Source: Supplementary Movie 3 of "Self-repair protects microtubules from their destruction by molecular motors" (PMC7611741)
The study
The authors use purified proteins, outside cells, to ask whether the mechanical work of moving motors (kinesins and dynein) affects the microtubules they act on.

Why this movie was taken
It follows individual microtubules at high magnification in a gliding assay. Human kinesin-1 is fixed to the glass and, with ATP, propels microtubules along the surface. The microtubules have a GDP-tubulin shaft, not stabilised by taxol, and a short cap of GMPCPP-tubulin at each end that protects the ends from depolymerising. No free tubulin is described as added in this assay. White signal is fluorescent tubulin (20% labelled); motors are not shown, and caps and shaft are not separated by colour. There are six panels (two rows of three), each apparently a separate example. Software tracked one microtubule per panel and re-centred the field on it, so its own gliding is largely cancelled and other objects may seem to shift. TIRF microscopy, one image every 5 s; the printed clock runs from 0 to 160 s. Scale bar 20 µm.

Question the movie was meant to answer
What happens to the length, shape and brightness of individual capped microtubules along their shaft and at their ends while they glide on kinesin-1?

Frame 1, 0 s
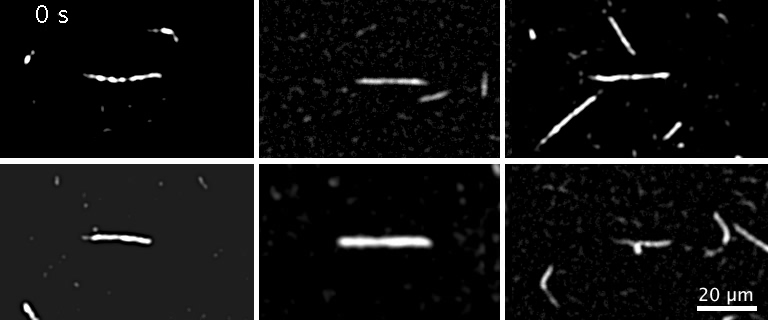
Each filament is a microtubule: αβ-tubulin dimers joined head to tail into protofilaments, which close side by side into a tube. Kinesin-1 normally uses ATP hydrolysis to step toward the plus end. Because these motors are fixed to the glass, their steps should instead drive the microtubule along with its minus end leading. The GDP-tubulin shaft is metastable. Its dimers favour a curved shape but are held straight by their neighbours, and without taxol or added free tubulin it survives mainly because the GMPCPP caps protect its ends. The experiment asks whether motor forces, which load the lattice at many points, can loosen or remove dimers and so damage the shaft away from its protected ends.

At 0 s all six tracked microtubules still have long shafts, roughly 20–30 µm if the scale bar applies throughout, with no established break. Most are nearly straight, so they are not visibly buckling. Tubulin signal is uneven along some shafts, notably the beaded upper-left one, where it falls to about a fifth of the typical shaft level near the middle, about 14 µm from the left end. Sparse 20% labelling and image processing could cause this, so it is not yet evidence of lattice loss. A short side projection on the lower-right microtubule may be a small fragment touching or crossing it. A single frame cannot show gliding; these lengths and intensities are the baseline.

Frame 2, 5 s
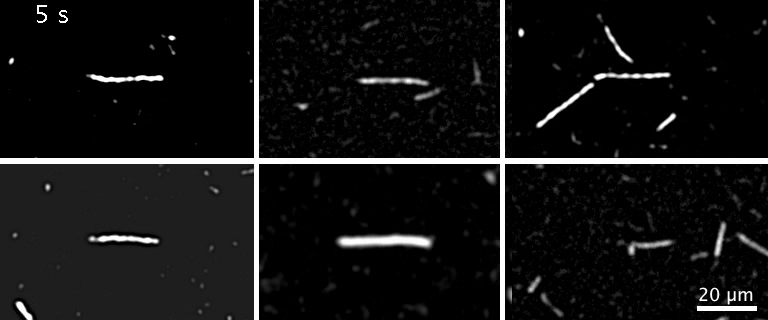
The microtubules are probably being carried along by kinesin-1 while their shafts stay continuous. Neighbouring microtubules and fragments change position relative to the tracked ones, as expected for gliding, though the re-centring prevents a direct speed reading. Five tracked microtubules keep nearly their starting length and remain almost straight, so the motors have not visibly broken or buckled them.

Most of the upper-row beading rearranges within 5 s. Labelled dimers fixed in a lattice cannot shuffle like that, so most of this unevenness reflects focus, noise or processing, not dimer loss. The dim stretch near the middle of the upper-left shaft is much shallower but still detectable, so sparse labelling or a small defect remains possible there.

The lower-right microtubule differs: its dim left stretch is almost lost from view, and its side projection now lies at that end, leaving about 15 µm. Tubulin may have been lost there, or that stretch may have lifted out of the TIRF field. An untracked bent neighbour in the same panel now appears as two short pieces. Together they measure about 15 µm, close to the bent filament's 16 µm, so it may have broken at the bend with little loss, or two abutting microtubules may be separating.

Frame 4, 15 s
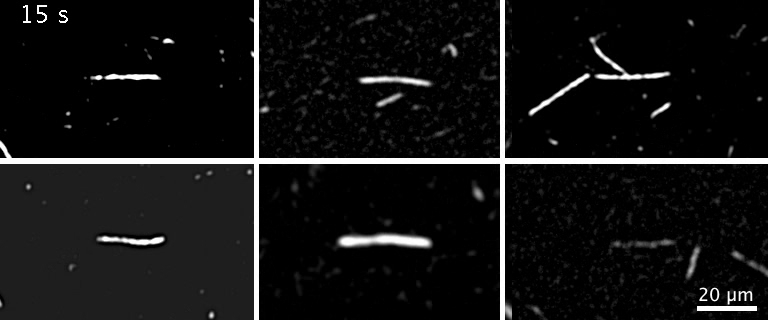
The microtubules are still gliding with their shafts largely intact, so about 15 s of kinesin-1 work has not visibly cut or clearly shortened the tracked ones. In the upper-middle panel, a short fragment passes the tracked microtubule at roughly 1 µm/s relative speed (if the scale bar applies there), plausible for kinesin-1-driven gliding.

The lower-right microtubule is about 21 µm long again. Without free tubulin it should not regrow, so its shortening at 5 s was not true loss; that stretch had probably left the TIRF field or fallen below detection. Its present dimness is shared by its neighbours, which argues against selective loss of dimers. By 10 s the two pieces of its bent neighbour had moved farther apart, each along its own axis. That fits either a break at the bend or two microtubules parting, but neither piece collapsed within 5 s.

In the upper-right panel, one neighbour separates after apparent contact and another now meets the shaft, which shows no break there.

The upper-left microtubule is the one to watch: a gap now interrupts its signal near the left end, with dim tubulin beyond. This could be early lattice loss just inside the cap, but one frame cannot exclude flicker.

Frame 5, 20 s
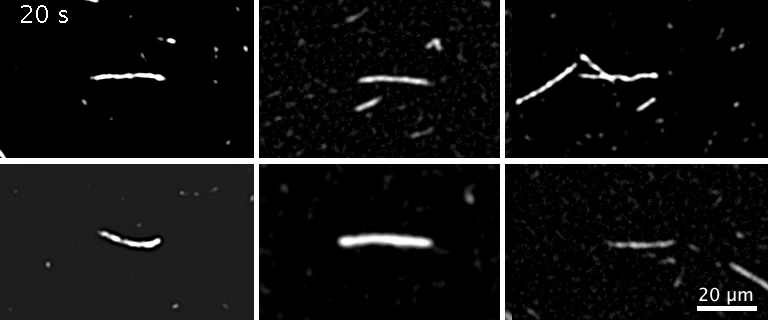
The motors are now bending some microtubules without visibly cutting them. The lower-left shaft has gone from nearly straight to a smooth arc at almost the same length, about 21-22 µm. Probably its free leading tip swung sideways before binding the next kinesin, and the rest followed that curved path. Such a gentle bend needs no lattice damage.

In the upper-right panel, the neighbour that met the tracked shaft now projects slightly past its far side, so it is probably gliding across it. Its visible part looks shorter, but some may overlap the shaft. The tracked microtubule has become wavy beyond the contact, perhaps because the crossing one obstructs it or because motors pull unevenly. It remains continuous and about 25 µm long.

The upper-left gap has closed. Without free tubulin the lattice should not refill in 5 s, so the gap flagged at 15 s was most likely flicker, not early lattice loss. The other three tracked microtubules keep their lengths.

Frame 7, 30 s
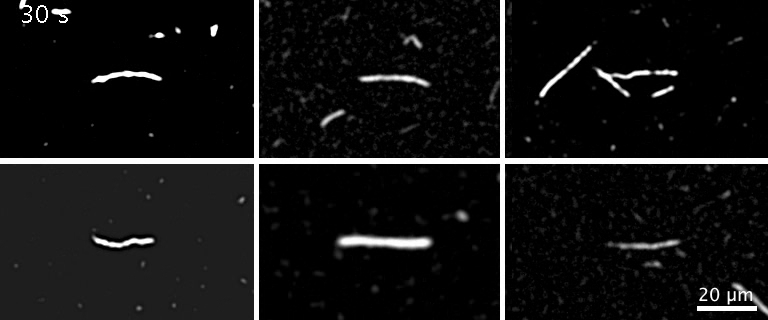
Kinesin-1 has driven two microtubules past each other in the upper-right panel without severing either. The crossing neighbour now lies mostly beyond the tracked shaft and again measures about 14 µm, so its apparent shortness at 20 s was overlap. Relative to spots that look stuck to the glass, the tracked microtubule advanced about 6-7 µm in 10 s, which identifies its right end as leading. Its wave stayed nearly fixed on the surface as the shaft slid through, so the bend is probably a path set by bound motors rather than a kink in the lattice. The trailing end now merges with the neighbour, so the roughly 22 µm still distinct does not establish shortening.

A dim notch about 8 µm behind its leading end is nearly a gap. It appears to travel with the shaft, making it a better candidate for local dimer loss than the earlier flicker, but it must persist.

The lower-left arc has become wavy and the upper-left shaft now arches, both at nearly constant length: motors steer them without visible breakage. The others remain continuous.

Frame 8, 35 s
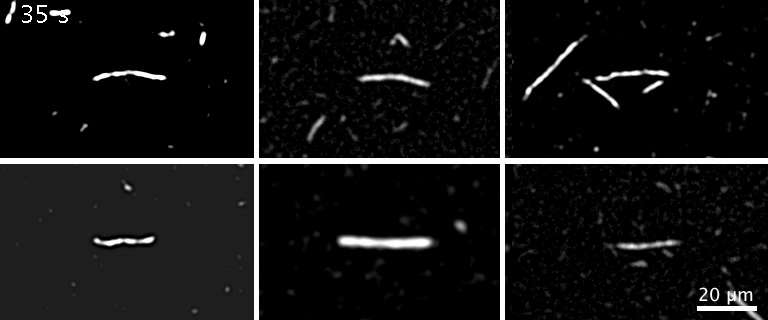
Kinesin-1 has pulled the crossing pair in the upper-right panel fully apart, and both microtubules come out whole. With its trailing end clear again, the tracked microtubule measures about 24 µm, close to the 25 µm seen at 20 s, so the shorter distinct length at 30 s was mostly overlap. It advanced roughly 3 µm relative to a spot that looks stuck to the glass, about 0.6 µm/s, much the same pace as before.

Its notch remains about 8 µm behind the leading end, so it does travel with the shaft, but it is now much shallower. Without free tubulin, lost dimers should not be replaced, so much of that depth was probably flicker, over a sparsely labelled stretch or a small defect. The long diagonal neighbour's dim tips now join its shaft; this is variable detection, not growth.

The lower-left wave is flattening at constant length, fitting a shaft that follows its motors. The other tracked microtubules show no clear loss.

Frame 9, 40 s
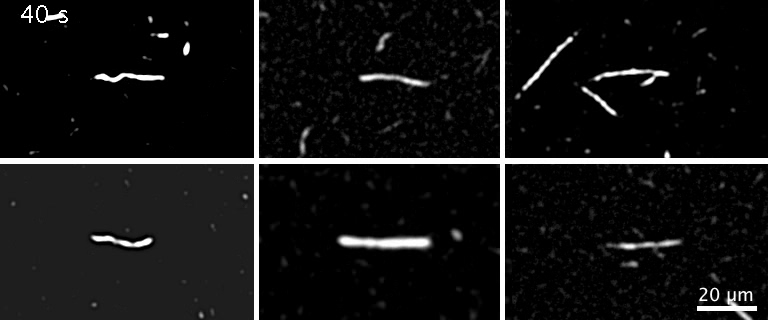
Kinesin-1 keeps bending and steering the microtubules, still without visibly cutting or clearly shortening a tracked one. In the upper-right panel, a short fragment now meets the tracked shaft about 4-5 µm behind its leading end. Its visible part has shrunk from about 7-8 to 6 µm, probably because its tip overlaps the shaft. The tracked microtubule stays continuous at about 24-25 µm. Its notch, expected about 8 µm back, is not distinct in this frame. Its depth therefore varies from frame to frame, which excludes a lasting complete gap but not a sparsely labelled or partly damaged site.

The upper-left arch has straightened except for a tighter bend near the left end, and the lower-left shaft is strongly wavy again, so its flattening at 35 s was only a passing shape. Such local waves could form when motors push one stretch faster than the next lets it through, or when the shaft follows a wandering tip. An untracked bent fragment in the upper-middle panel has opened into a gentler curve without splitting, so probably its bend was elastic rather than a break.

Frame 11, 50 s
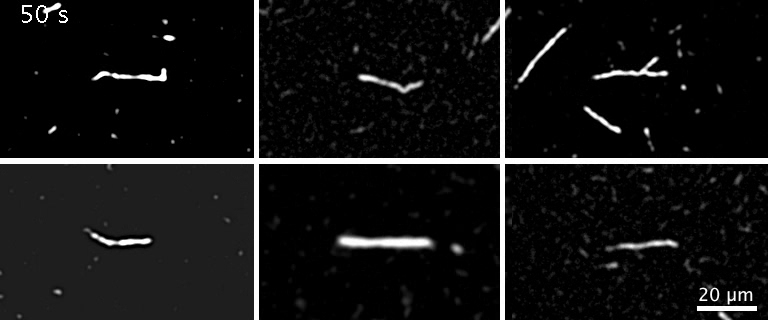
Kinesin-1 pulls a short fragment across the upper-right microtubule, which stays whole but shows its weak spot again. The fragment begins on one side of the shaft, straddles it at 45 s and projects from the other by 50 s. At 45 s a gap opens about 9 µm behind the leading end, close to the earlier notch. The gap is gone at 50 s, but the fragment now overlaps the same place and could hide it. A sparsely labelled stretch or a small defect both remain possible.

The upper-middle microtubule bends near its right end, and the bend moves back along the shaft from about 3 to 7 µm in 5 s, a gliding-like pace. Probably the tip turned first and the shaft follows its path; contour length stays about 23 µm.

The apparent hook on the upper-left microtubule is an arriving fragment. A dim tip extending the lower-left one is likely fluctuating detection or a touching fragment, since regrowth needs free tubulin.

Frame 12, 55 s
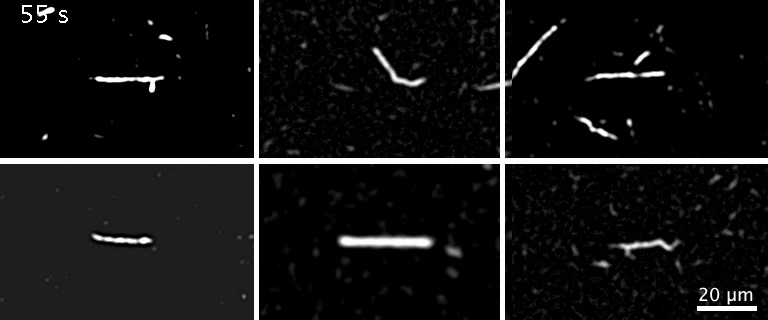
Kinesin-1 has carried the short fragment clear of the upper-right microtubule, exposing the weak spot the fragment was hiding: a deep notch about 8-9 µm behind the leading end, the site that dimmed at 30 and 45 s. Its return at the same place while the shaft glides makes purely random flicker less likely. Sparse labelling or a small defect could explain it, but dim tubulin still bridges the site, and the microtubule remains about 25 µm long.

The upper-middle bend has moved back from about 7 to 10 µm behind the right tip, while the tip itself turns again. A neighbour rotates by about the same 40° as the trailing arm, so that arm's swing is mostly the tracking realigning the field. This supports a shaft following its leading tip along bound motors.

The upper-left fragment now projects from the opposite side, apparently crossing an unbroken shaft. The lower-right microtubule zigzags near its right end without a clear break; the lower-left one straightens, and its extra dim tip vanishes, again arguing against regrowth.

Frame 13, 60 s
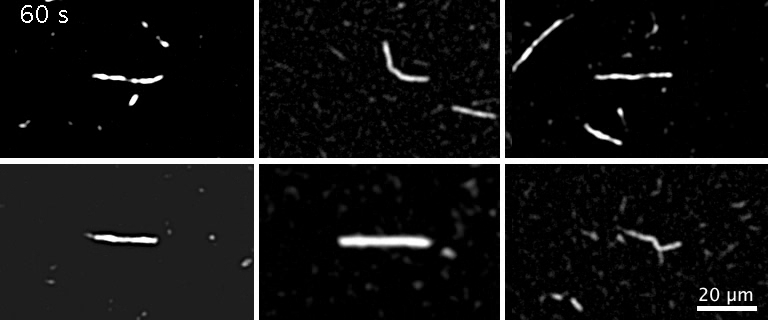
Kinesin-1 keeps steering unbroken shafts around bends. The upper-middle bend has moved from about 10 to 12-13 µm behind the leading tip and become rounder; contour length stays near 22-23 µm. A sharp bend in the lower-right microtubule likewise lies farther from its right end, about 7 instead of 3-4 µm, as expected if the shaft follows its tip.

The lower-right side projection now lies apart near the trailing end, supporting a separate fragment rather than splayed lattice. A new projection at the bend is probably another fragment the shaft has reached. The microtubule looks shorter, about 19 µm, but its dim trailing tip has misled us before.

The upper-left microtubule emerges whole from its crossing, slightly curved, with a thin spot near its middle where signal was also low at 0, 45 and 50 s. In the upper-right panel, the short fragment that crossed earlier is no longer recognisable. It either let go of its motors or disassembled within 5 s; one interval cannot tell which. The tracked shaft there remains about 25 µm long. The lower-left dim tip returns, again variable detection rather than growth.

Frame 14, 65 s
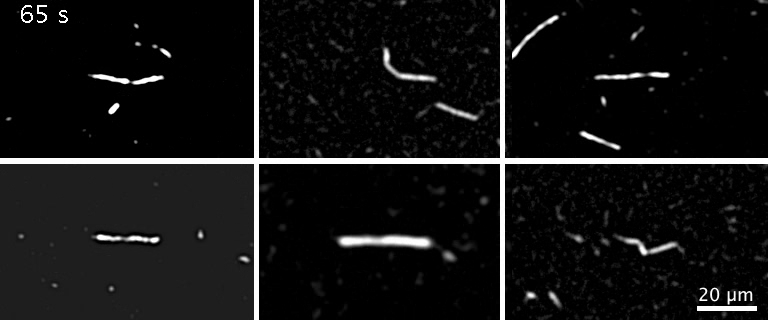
Kinesin-1 keeps threading shafts around bends fixed by the surface path. In the upper-middle microtubule the bend now lies about 14 µm behind the leading tip, and the trailing arm has shortened to about 8 µm, so contour length stays near 22 µm. The lower-right bend has likewise moved from about 7 to 12 µm behind its right end. That microtubule again measures at least 21 µm, so its apparent shortening at 60 s was not real loss. The projection at its bend is no longer seen, as expected for a passing fragment.

The upper-left microtubule is now the one to watch: its signal falls to about a quarter of the typical shaft level at a shallow bend 10-11 µm from the right end, where the shaft was already thin at 60 s. The same part of the shaft also looked dim at 0-10 s and 45-50 s, so sparse labelling or a defect there is more likely than random flicker. Both halves remain aligned, which argues against a complete break.

The lower-left microtubule loses its dim tip again and shows a deep dimming near its middle. The upper-right and lower-middle ones show no clear loss.

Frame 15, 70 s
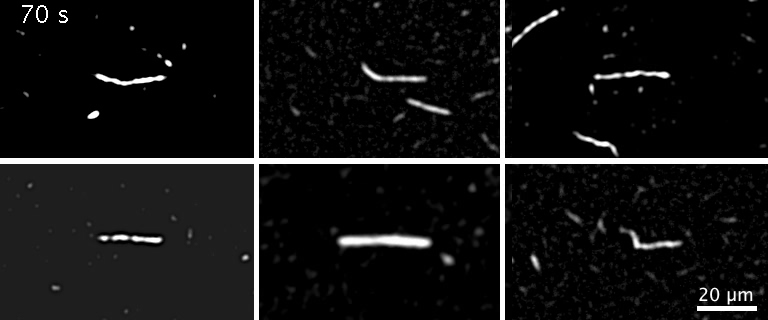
Kinesin-1 keeps gliding the microtubules through fixed bends, and the upper-left one has not separated. Its shaft is again a continuous, shallow arc of about 24 µm, with only slight dimming near the middle. Lost dimers could not be replaced in 5 s without free tubulin, so the 65 s gap was not a complete break. Fluctuating detection over a sparsely labelled or partly damaged stretch fits both frames.

In the upper-middle microtubule the bend lies about 16 µm behind the leading tip. The remaining trailing arm now meets the shaft at only about 45°, probably because its end has already rounded the first part of the turn. Contour length holds near 23 µm, so the shaft is straightening beyond the turn without visible loss. The lower-right bend likewise moves from about 12 to 15 µm behind its right end.

The lower-left shaft shows a deep notch about 4 µm from its left end, a site to recheck given its earlier beading. The upper-right and lower-middle microtubules keep their lengths.

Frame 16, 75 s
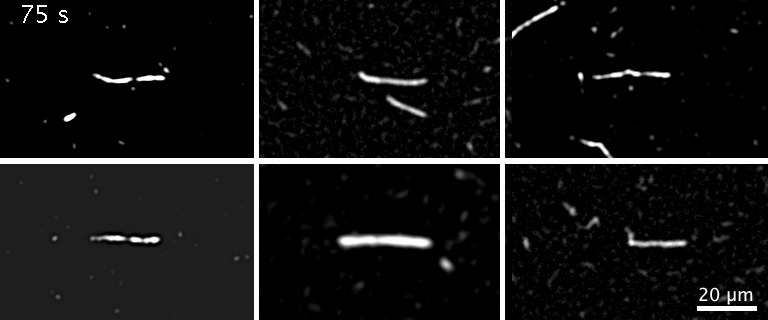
Kinesin-1 has nearly finished pulling two shafts through their turns. The upper-middle bend now lies about 20 µm behind the leading tip, leaving only a few micrometres of trailing arm, and the shaft that has passed it is nearly straight; contour length stays near 23 µm. The lower-right bend has moved from about 15 to 18 µm behind its right end, with a short trailing stub left and total length near 22 µm. Neither turn has visibly cut its shaft.

In the upper-left microtubule a gap reopens 10-11 µm from the right end, where it appeared at 65 s. Its return supports a weak site that moves with the shaft, either sparse labelling or a small lattice defect, but the intervening continuous signal and the aligned halves argue against complete severing.

The lower-left notch near the left end fades, which fits fluctuating detection. A deeper gap now lies near the middle, about 11 µm from the right end, where this shaft also dimmed at 45-50 and 65 s, so that site is the better candidate for a real defect. The upper-right and lower-middle microtubules keep their lengths.

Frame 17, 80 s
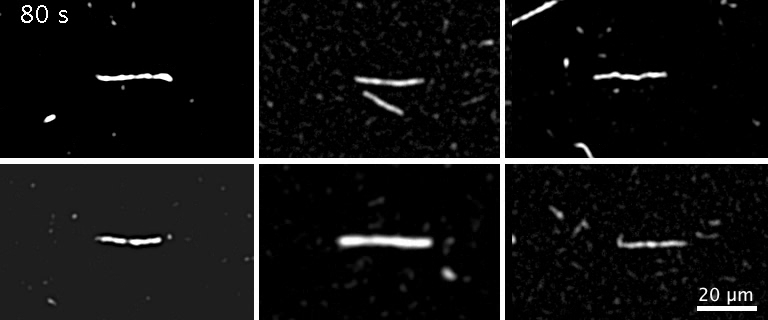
Kinesin-1 has now pulled the upper-middle microtubule right through its turn. The sharp bend is gone, leaving a shallow arc of about 23 µm, so the lattice straightened without visible loss, as expected for elastic bending. Its 14-15 µm neighbour shifts about 8 µm relative to it, faster than the bend's recent pace. The two are therefore probably gliding in roughly opposite directions, and the neighbour's tip is nearing the shaft.

The lower-right corner now lies about 23 µm behind the right end, so essentially the whole shaft has passed it without shortening. The short stub still standing there may be the last of the trailing end or a separate fragment at the corner.

The upper-left gap has narrowed to a mild dimming, with the shaft continuous at about 25 µm. Without free tubulin this is not repair, so 75 s was not a complete break, though a weak or sparsely labelled site remains possible. The lower-left notch persists about 11 µm from the left end, now at a slight bend, and deserves rechecking. The upper-right and lower-middle microtubules show no clear loss.

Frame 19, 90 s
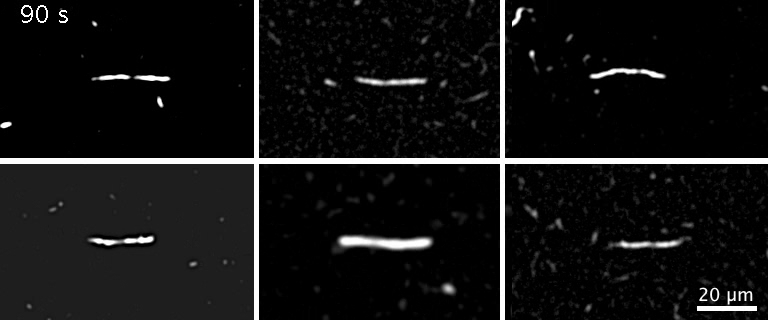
Kinesin-1 surfaces now probably show a microtubule disassembling, but it is an untracked one. The upper-middle neighbour falls from about 14-15 to 12 µm by 85 s, with its trailing part bent, then only a roughly 4 µm piece remains where its leading tip should have glided. A break in the shaft would expose unprotected GDP-tubulin that unzips rapidly, leaving a remnant that may include the leading GMPCPP cap. Losing about 8 µm in 5 s is very fast for one end, so several breaks, or part of the shaft leaving the TIRF field, are possible. The tracked shaft beside it stays whole.

The weak sites recur: a clear gap in the upper-left microtubule about 12 µm from its right end, with signal down to about a tenth of the typical shaft level, the lower-left notch near 10-11 µm from its left end, and a transient upper-right gap 9-10 µm behind the leader. Their aligned halves argue against complete severing.

The lower-right stub now lies clearly behind the full-length shaft, so it was a separate fragment at the corner and not the trailing end. Lower-middle is unchanged.

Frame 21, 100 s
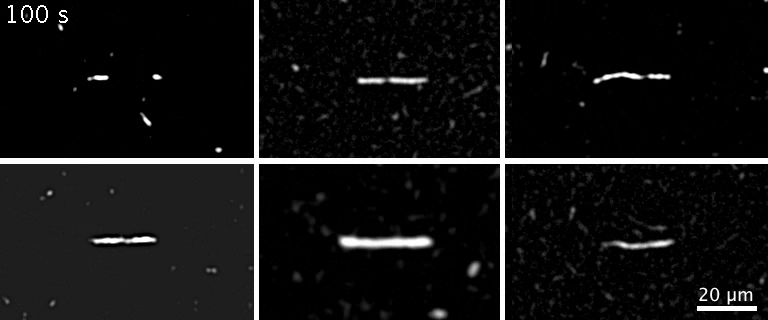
Kinesin-1 gliding now ends in the breakage of a tracked microtubule: the upper-left shaft probably severs at its weak site and disassembles in both directions. At 95 s a thin bridge remains about 11 µm from the right end, near where gaps opened at 65, 75 and 90 s. By 100 s only end pieces of about 7 and 3 µm remain, separated by roughly 15 µm.

A complete break exposes two uncapped GDP-tubulin ends, whose protofilaments can curl outward and release dimers. Each retreated about 6-7 µm in at most 5 s, which is fast, so extra breaks are possible. The remnants probably carry the stable GMPCPP caps and still span nearly the original length. A neighbouring fragment stays bright, arguing against panel-wide signal loss. This part of the shaft was already dim in the first frames and was deeply dim at 85, 90 and 95 s, so a sparse or defective stretch that lost more dimers is the likeliest origin.

The remnant of the upper-middle neighbour keeps gliding past as a spot of about 2 µm, as expected for a stable cap still held by motors.

The upper-right notch recurs 8-9 µm behind its leader, the lower-left one persists near 11 µm, and the upper-middle shaft shows a new deep notch about 10 µm from its left end. The other five keep their lengths.

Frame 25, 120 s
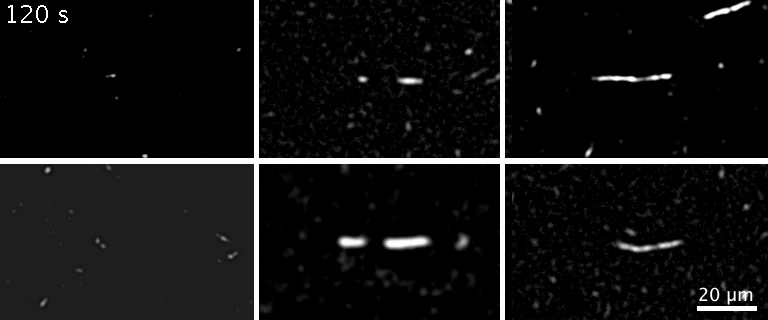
Three more microtubules fail on kinesin-1, each probably severing at a weak spot in its shaft, with no visible loss from the protected ends first. The lower-left one splits by 110 s around its persistent notch, leaving end pieces of about 5 and 4-5 µm, and only specks remain by 115 s. In the upper-middle microtubule the gap seen at 100 s stays dim until it opens to about 10 µm at 120 s. The lower-middle one thins locally from about 105 s and parts at that site, leaving a narrower gap of about 6 µm, probably caught sooner after breaking.

Local dimer loss probably weakens the lattice until it breaks, exposing uncapped GDP-tubulin that disassembles quickly toward both caps. The upper-left remnants shrink to cap-like spots still about 22 µm apart at 105-110 s, then nearly vanish, perhaps by detaching.

The upper-right microtubule remains whole with its usual notch. The lower-right one is also whole but narrows about 9 µm behind its right end, a site to watch.

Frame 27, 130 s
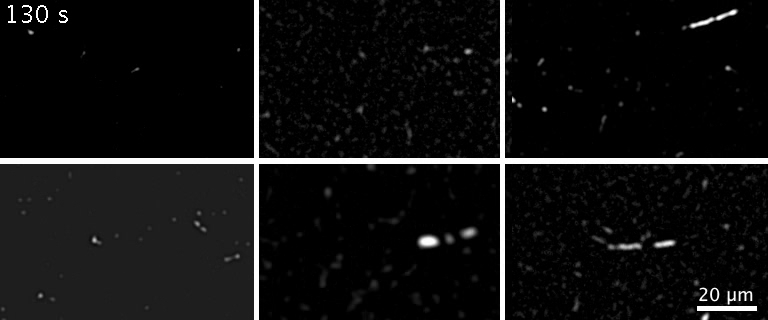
The remaining two tracked shafts now fail on kinesin-1. The upper-right microtubule breaks by 125 s into pieces of about 12 and 5 µm; the 9 µm gap spans the notch that recurred 8-9 µm behind its leader, which supports a pre-existing weak site there. By 130 s only specks remain, while its neighbour stays bright, so the whole panel has not lost signal. Losing 12 µm in 5 s suggests further breaks or detachment as well as shrinkage. The lower-right microtubule probably follows: a 4 µm gap opens about 9 µm behind its right end, where the shaft had narrowed at 120-125 s, though only one frame shows the gap itself.

The lower-middle pieces show how the shaft is lost. Their broken ends retreat at about 1 µm/s or slightly faster while the outer ends barely change, as expected if exposed GDP-tubulin peels away toward stable GMPCPP caps. The left piece shrinks to a spot, then disappears. The upper-middle right piece likewise shortens from its broken end, then vanishes, perhaps because its short remnant detaches.

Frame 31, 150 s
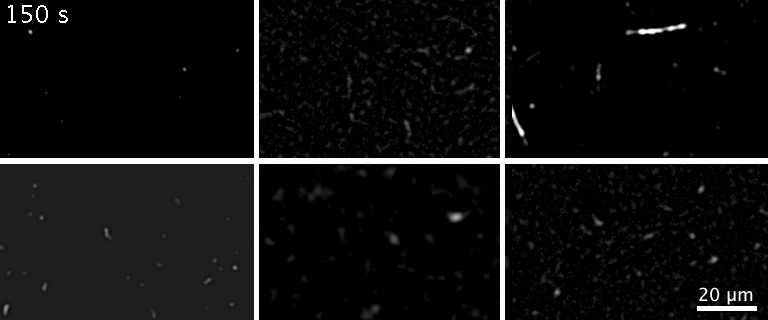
Kinesin-1 gliding has now ended with the destruction of all six tracked microtubules. The lower-right break was real: by 135 s the roughly 7 µm right piece is gone and only about 6 µm of dim shaft remains of the left one, and by 140 s only scattered specks are left. Loss that fast fits exposed GDP-tubulin peeling away from the break, probably helped by further breaks or by short remnants letting go of their motors.

In the lower-middle panel the last remnant dims and vanishes by 140 s. The compact spot that persists to 150 s is not its cap: it is a short bystander, about 4-5 µm long, that was already beside the intact shaft at 95 s.

The motors are still working. The upper-right neighbour advances about 13 µm in 20 s relative to spots that look stuck, roughly 0.65 µm/s, and another microtubule glides into that panel. Both remain bright, so breakage happens at different times in different shafts, and this panel's signal has not simply bleached.

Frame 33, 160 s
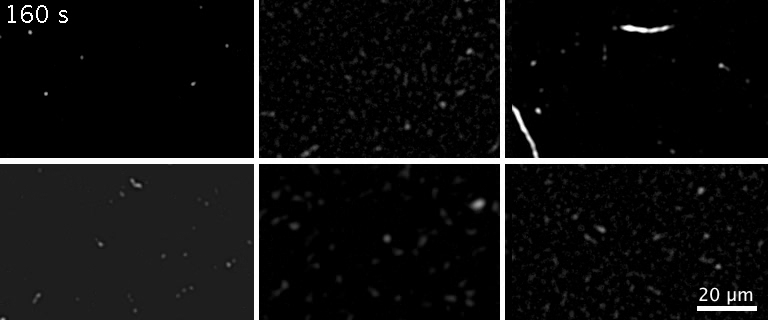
Kinesin-1 is still moving the surviving microtubules, while none of the six tracked shafts re-forms. With no free tubulin described, released dimers cannot readily rebuild a lattice.

In the upper-right panel, a bystander remains about 18 µm long and gently curved, advancing roughly 7 µm in 10 s relative to spots that look stuck. The second microtubule shows more of its shaft and now reaches the panel's lower edge; it is gliding into view, not growing. Motors therefore remain active, and exposure to them has not broken every lattice by 160 s. Probably defects begin and spread at different times in each shaft.

The short lower-middle bystander is still present and moves away from a neighbouring spot, so at least one of them is probably mobile, if both are the same objects throughout. It could be an older cap-bearing fragment carried by motors, but cap identity cannot be read from unmarked tubulin.

Overall, the movie supports failure within the shaft followed by rapid GDP-lattice loss. Without a motor-free or no-ATP control here, it cannot alone prove that kinesin work caused it.

